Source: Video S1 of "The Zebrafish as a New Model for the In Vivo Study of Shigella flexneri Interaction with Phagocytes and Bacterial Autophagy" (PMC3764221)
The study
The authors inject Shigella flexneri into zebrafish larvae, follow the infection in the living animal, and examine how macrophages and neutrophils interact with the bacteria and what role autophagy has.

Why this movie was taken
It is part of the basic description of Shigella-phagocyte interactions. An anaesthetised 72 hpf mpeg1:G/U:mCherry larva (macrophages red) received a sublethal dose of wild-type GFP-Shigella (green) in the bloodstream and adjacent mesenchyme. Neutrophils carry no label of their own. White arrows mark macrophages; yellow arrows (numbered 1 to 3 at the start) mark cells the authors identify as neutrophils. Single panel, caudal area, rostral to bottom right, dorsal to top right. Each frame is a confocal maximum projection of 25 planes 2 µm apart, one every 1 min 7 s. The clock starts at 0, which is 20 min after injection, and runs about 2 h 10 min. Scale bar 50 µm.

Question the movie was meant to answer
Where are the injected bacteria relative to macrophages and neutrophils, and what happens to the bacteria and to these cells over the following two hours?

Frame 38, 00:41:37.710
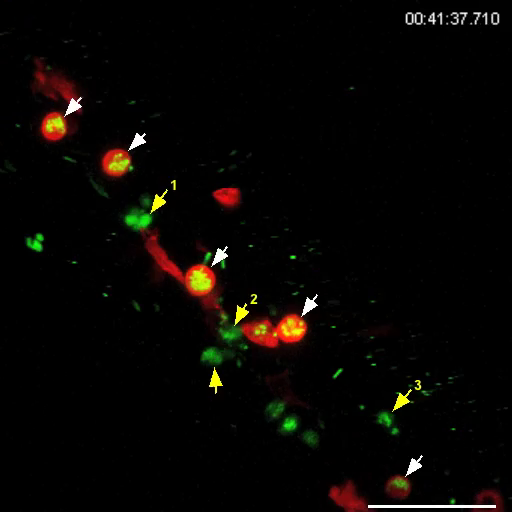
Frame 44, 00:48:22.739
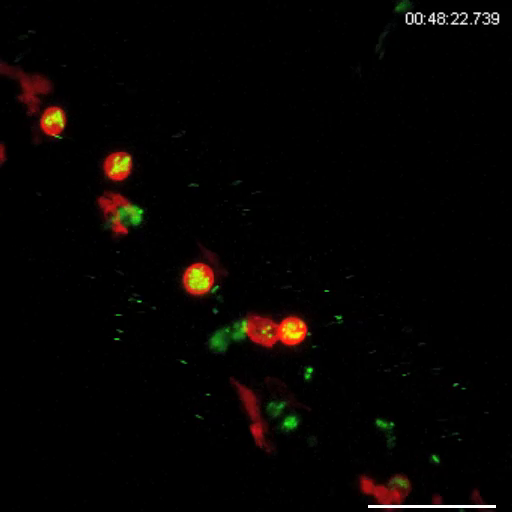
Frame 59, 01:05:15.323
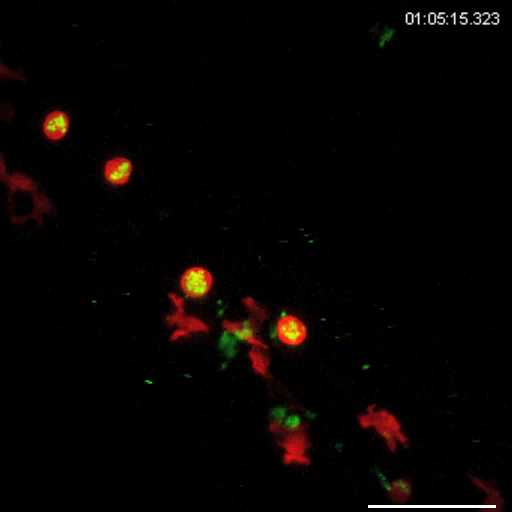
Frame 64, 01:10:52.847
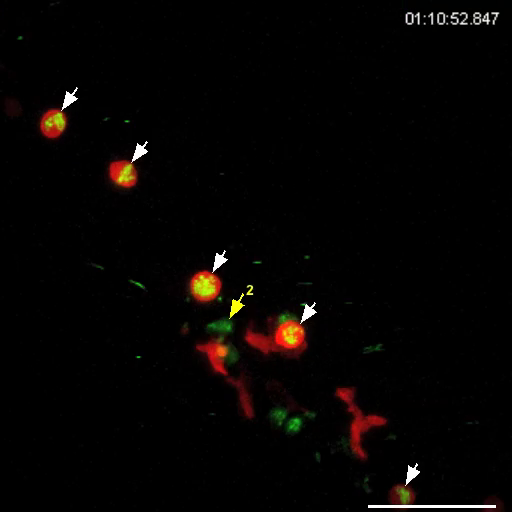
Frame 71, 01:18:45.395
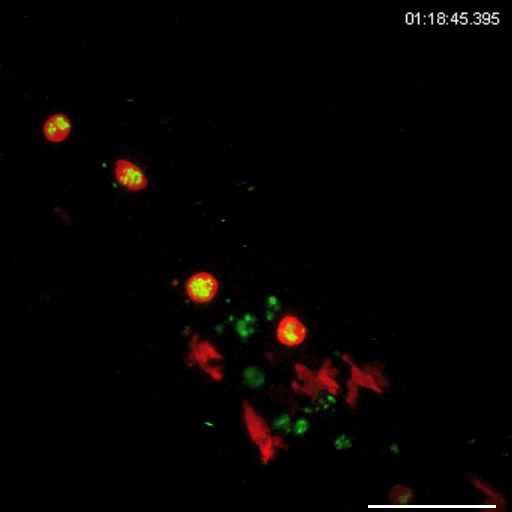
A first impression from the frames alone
A loaded macrophage may empty its bacteria and return to the branched, motile state. Seen: this macrophage is rounded and full of GFP compartments until about 30 min. By frame 47 it keeps strong mCherry but holds only a faint GFP punctum. By frames 50-54 an irregular, spreading mCherry body occupies its place between neutrophil clusters, and from frame 57 branched, GFP-poor macrophages lie there. The round partner keeps both its load and its shape. Known: macrophages can degrade bacteria, and zebrafish macrophages switch between rounded and branched forms. Inference: the disappearance may be recovery rather than loss, with loaded/anchored and empty/motile as two reversible states of one cell. The identity of the branched cell is not proven because tracks merge with arriving macrophages.

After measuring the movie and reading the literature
One macrophage loses its Shigella glow, then spreads
In an infected zebrafish larva, one of seven Shigella-loaded macrophages lost about three quarters of its bacterial glow in half an hour and then changed from a compact to an irregular shape without the burst seen in dying cells, but it was lost from view minutes later, so recovery is not proven.

Two tests that the recovery claim needs could not be met: the cell is lost after frame 56, so resumed motility is not shown, and with GFP alone, killing cannot be separated from acid quenching. The count also speaks against generality: 1 of 7 loaded macrophages here, and 0 of 6 followed with wild-type Shigella in Videos S3 and S5.

What is seen is still specific. The left member of a touching pair falls from 92k to 20k GFP over frames 20-47 while its mCherry stays strong. A second method with local background gives 62 to 14 by frame 45. Four other loaded cells, one of them touching it, keep 75-88% over the same frames, and a fifth is flat until it leaves at 29. Bleaching or focus cannot give that contrast. The first drop precedes neutrophil contact; the later one overlaps it.

The shape change is real but starts from less than a sphere: the cell had processes at 20-30 and a tapered end at 30-36. It is compact at 47, sprouts at 48 and is angular at 49-50. No bright macrophage is seen entering, though projection at 1.1 min cannot exclude overlap. Projected red falls about 40% at this step, then holds to 55; at 56 the body stretches downward and at 57 its place is empty. Branched cells nearby are at least partly newcomers.

Bursting looks different. In S3 cell 4, red vanishes and green remains; cells 1, 2, 3 and 5 and the S5 cell also end as green remains. Here green goes first. But cell 4 lost GFP before it burst, so dimming does not predict survival, and death with neutrophil uptake remains about 20% likely.

With non-virulent bacteria in S2, the one cell measured becomes irregular as its bacterial signal falls, over hours. The source figure arrows our cell as infected at 00:41 and not at 01:11, without comment, and the caption calls bacteria in macrophages seemingly intact. Fig. S2 cannot resolve single cells.

The general idea is known: zebrafish macrophages become vacuolated, slow, revert within 4 h and move again (PMC4819607). What is left is one possible instance with virulent Shigella. Cause and any link between emptying and spreading are untested.

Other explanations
1) Death, fragmentation or neutrophil uptake at 48-57 after partial dimming: about 20%. For: neutrophil contact at 34-36, 43-44, 48-54; red drop at 47-50; all 5 tracked S3 cells and the S5 cell die, and S3 cell 4 dimmed first. Against: a coherent red body persists to 55-56; green maximum in the last body is 37; the overlapping neutrophil is plain green by 55.
2) Substitution by an overlying macrophage at 47-50: about 12%. For: projection, 1.1 min sampling, dim red processes around the pair. Against: the loaded cell would have to vanish in the same minute; no bright entrant seen. Does not affect the GFP loss.
3) Transfer of bacteria to a neutrophil: about 6%. For: the later drop (frames 36-43) overlaps contact. Against: the first drop precedes it.
4) Bleaching, focus or display: under 2%.
5) Second-hand cargo (compatible with the main account): S3 frames 88-116 show a macrophage wrapping the remains of cell 4 and dimming from 77k-86k to about 25k. The focal cell's cargo source is unknown, since the pair is already merged at frame 1.

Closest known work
Nearest: PMC4819607 (opened, passages): wild-type zebrafish brain macrophages become vacuolated after phagocytosis, slow down, revert within 4 h and move again. Same: reversible loaded/slow and empty/motile states. Differs: uninfected, cell debris. What is left as new: only a possible single instance with wild-type Shigella.
PMC3764221 (source, opened): T3SS- bacteria degraded without death; wild-type persist or burst the cell. Differs: focal cell loses wild-type signal.
PMC11524473 (opened, passages): most developmental microglia become irreversibly phagocytic; a contrary case.
PMC9674339 (opened, passages): engulfment rate depends on cargo digestion; no infection.
PMC5196024 (opened, passages): Shigella with predatory bacteria; no single-macrophage recovery in passages read.
Abstract only: PMC5507465, PMC10846535, PMC10830131.

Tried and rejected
Tracking past frame 56: segmentation jumps to other cells and red windows mix in arrivals, so no before/after speed. A and B tracks in a check were badly seeded; a check replaces them. Frame 47 in a check not used (background ring). My earlier remark that initial saturation makes the loss an underestimate is dropped: only 3% of pixels are saturated. Lower cell as a second case: GFP flat, leaves in one frame, fate unknown. Sixth cell as a second case: stays round. S3 cells 1 and 2 as second cases: irregular for a long time but end as green remains. S2 areas at first and last frames of a check include merged or lost cells and are not used; S2 cells 1-5 not measured.

